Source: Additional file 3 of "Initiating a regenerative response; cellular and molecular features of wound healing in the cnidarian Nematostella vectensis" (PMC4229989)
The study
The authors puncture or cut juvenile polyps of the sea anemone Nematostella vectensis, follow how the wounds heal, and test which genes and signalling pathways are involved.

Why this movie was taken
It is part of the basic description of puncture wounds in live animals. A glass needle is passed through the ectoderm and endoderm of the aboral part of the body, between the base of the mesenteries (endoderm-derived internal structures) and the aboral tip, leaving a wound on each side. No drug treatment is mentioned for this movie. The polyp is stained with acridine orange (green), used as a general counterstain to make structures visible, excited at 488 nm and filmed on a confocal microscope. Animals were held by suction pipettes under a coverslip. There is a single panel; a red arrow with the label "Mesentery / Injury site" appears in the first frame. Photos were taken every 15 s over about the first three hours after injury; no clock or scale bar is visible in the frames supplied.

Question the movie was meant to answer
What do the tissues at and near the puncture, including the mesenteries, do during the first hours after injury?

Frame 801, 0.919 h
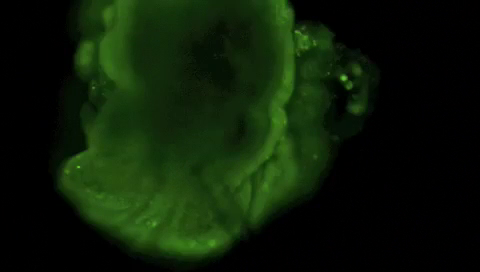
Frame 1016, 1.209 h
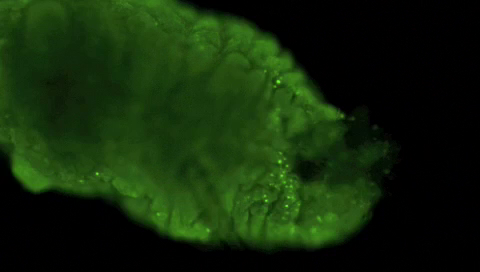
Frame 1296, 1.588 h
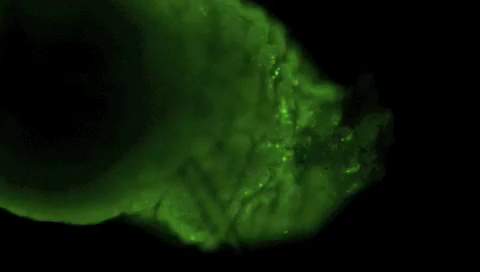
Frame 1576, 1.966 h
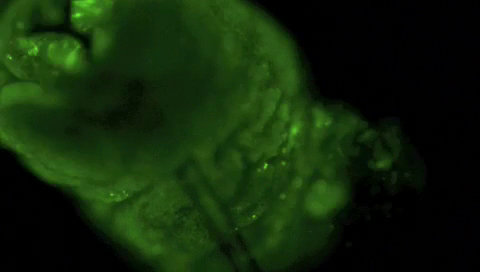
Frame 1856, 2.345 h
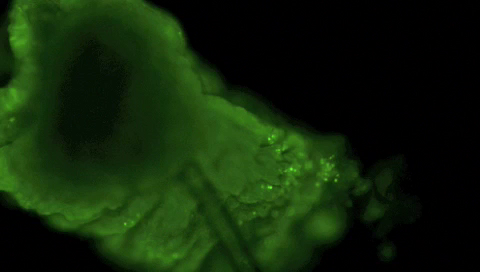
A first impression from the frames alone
A persistent annular crease may pinch the wounded aboral end off from the trunk. Seen: a puncta-lined crease separates the brighter trunk from dimmer, rounded tissue beyond it, for example at 1.03, 1.11, 1.54, 2.57 and 2.83 h. Near 0.77 h, and partly at 1.29 and 1.46 h, that distal part looks like a smooth, dark-centred dome narrowed at its base. The puncture lies between the mesentery bases and the aboral tip, so some aboral tip should lie beyond the wound. The dim tissue and 'dark notch' may therefore be physa at another depth rather than only an open hole. Established: Nematostella can reproduce asexually by a sustained constriction that pinches off the physa. Inference: the wounded polyp may use a similar ring constriction to isolate the leaking end. Alternatives are ordinary contraction folds, a pipette dent or a focal step.

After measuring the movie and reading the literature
Folded wound edge, not a pinched-off tail
In one punctured sea anemone, a lasting crease near the tail end looks more like the folded edge of the collapsed wound than a ring pinching the tail off, although a local squeeze could not be tested directly.

The decisive tests for a pinch cannot be run here: depth stacks, flow past the crease, a muscle marker, an unwounded held polyp and follow-up beyond three hours. All that follows concerns one animal.

The first reader saw a puncta-lined crease at the base of the wounded end and suggested fission-like isolation. The crease is real: about 14 of 16 evenly spaced frames show a boundary there, and a brightness fall stays near the same place for the whole recording. But it does not begin at 0.77 h. It is present in the earliest footage beside the structure labelled mesentery and injury site.

Narrowing is poorly supported. The outline has a neck at this level in 15 to 29 of 523 sampled frames depending on threshold, while the test finds 23 of 27 artificial necks. Two thresholds give more necks after 1.55 h than just before, which counts mildly against me, and the test misses folds that do not reach the outline. A rounded body lies just beyond the edge in about 6 of 16 regular frames. That is compatible with mesentery emerging from an open wound, but identity and passage are inferred, and in the other 10 it is absent or unclear.

Some tissue does lie beyond the crease. Smooth domes appear at frames 441, 689, 1073 and 1201, and that at 689 lasts less than about 40 s. A bar fixed in the camera frame, probably a pipette, lies alongside.

Other material cuts both ways. Additional file 1 has one deep neck that relaxes; my automatic count there failed its own visible case and is dropped. In Figure 6A, 3 of 20 injured polyps and 0 of 10 uninjured have a clear waist at the arrow by eye, a small, selected, unblinded sample, and Figures 2C and 3L show waists. Yet uncut polyps in the mucin panels also have a narrowed neck and rounded end, and Figure 1B shows a waist after head removal, far from the cut. A waist is therefore not specific to a puncture.

The paper already reports deflation for about four hours, an opening at two hours, mesentery plugging and mucus. Related work warns that folding and contraction imitate wound states, and fission pinching is a sustained constriction in unwounded adults. I favour a folded wound lip at about 70%, leave 15% for an ordinary or wound-level muscle ring, and give fission about 3%. Little is left as new beyond the crease's persistence in this one animal.

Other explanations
1. Ordinary or wound-level muscle ring without fission: about 15%. For: Additional file 1 has a deep neck at frame 981, changed at 988 and gone by 995; by my unblinded eye 3 of 20 injured main images in Figure 6A have a clear waist at the arrow against 0 of 10 uninjured, too few and selected to separate; waists in Figures 2C and 3L. Against wound specificity: uncut wild-type animals show a narrowed neck with rounded aboral end (mucin panels B and E), and Figure 1B shows an aboral waist 1 h after head removal, far from the cut. Test missing: muscle reporter and unwounded held polyp.
2. Fission-like isolation of the physa: about 3%. For: fission uses sustained constriction. Against: crease present from the start, few necks, no separation by 3 h. Test missing: follow-up for a day and dye flow.
3. Focal step or pipette dent alone: about 7%. For: single plane, fixed adjacent bar. Against: local folds persist through many focal states. Test missing: z-stack, free animal.
Unassigned: about 5%.

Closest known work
Nearest: PMC4229989 (opened), same movie; it explains collapse, open wound, plugging and mucus and shows unremarked waists. Left as new: only the note that this crease persists for three hours in one animal.
PMC4691047 (opened): after head amputation, folding and contraction make a real wound hard to tell from a depression, and closure from contraction; same ambiguity, other end.
PMC10264993 (opened): sustained physal constriction before fission, at a set position, in adults; no wound.
PMC5735930 (search abstract only): purse-string and crawling closure in Clytia; cell-sheet scale.

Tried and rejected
First outline test (216/523 with any neck) mixed in blobs and debris at the tip, so positions were separated and a synthetic control added. Puncta were rejected as a collar tracker. Automated neck count in Additional file 1 gave 2/250 then 51/261 but scored the visible neck at 981 as none, so neither number is used. Searches for wound-induced body constriction in cnidarians gave no direct match; limited to titles and abstracts of open papers.

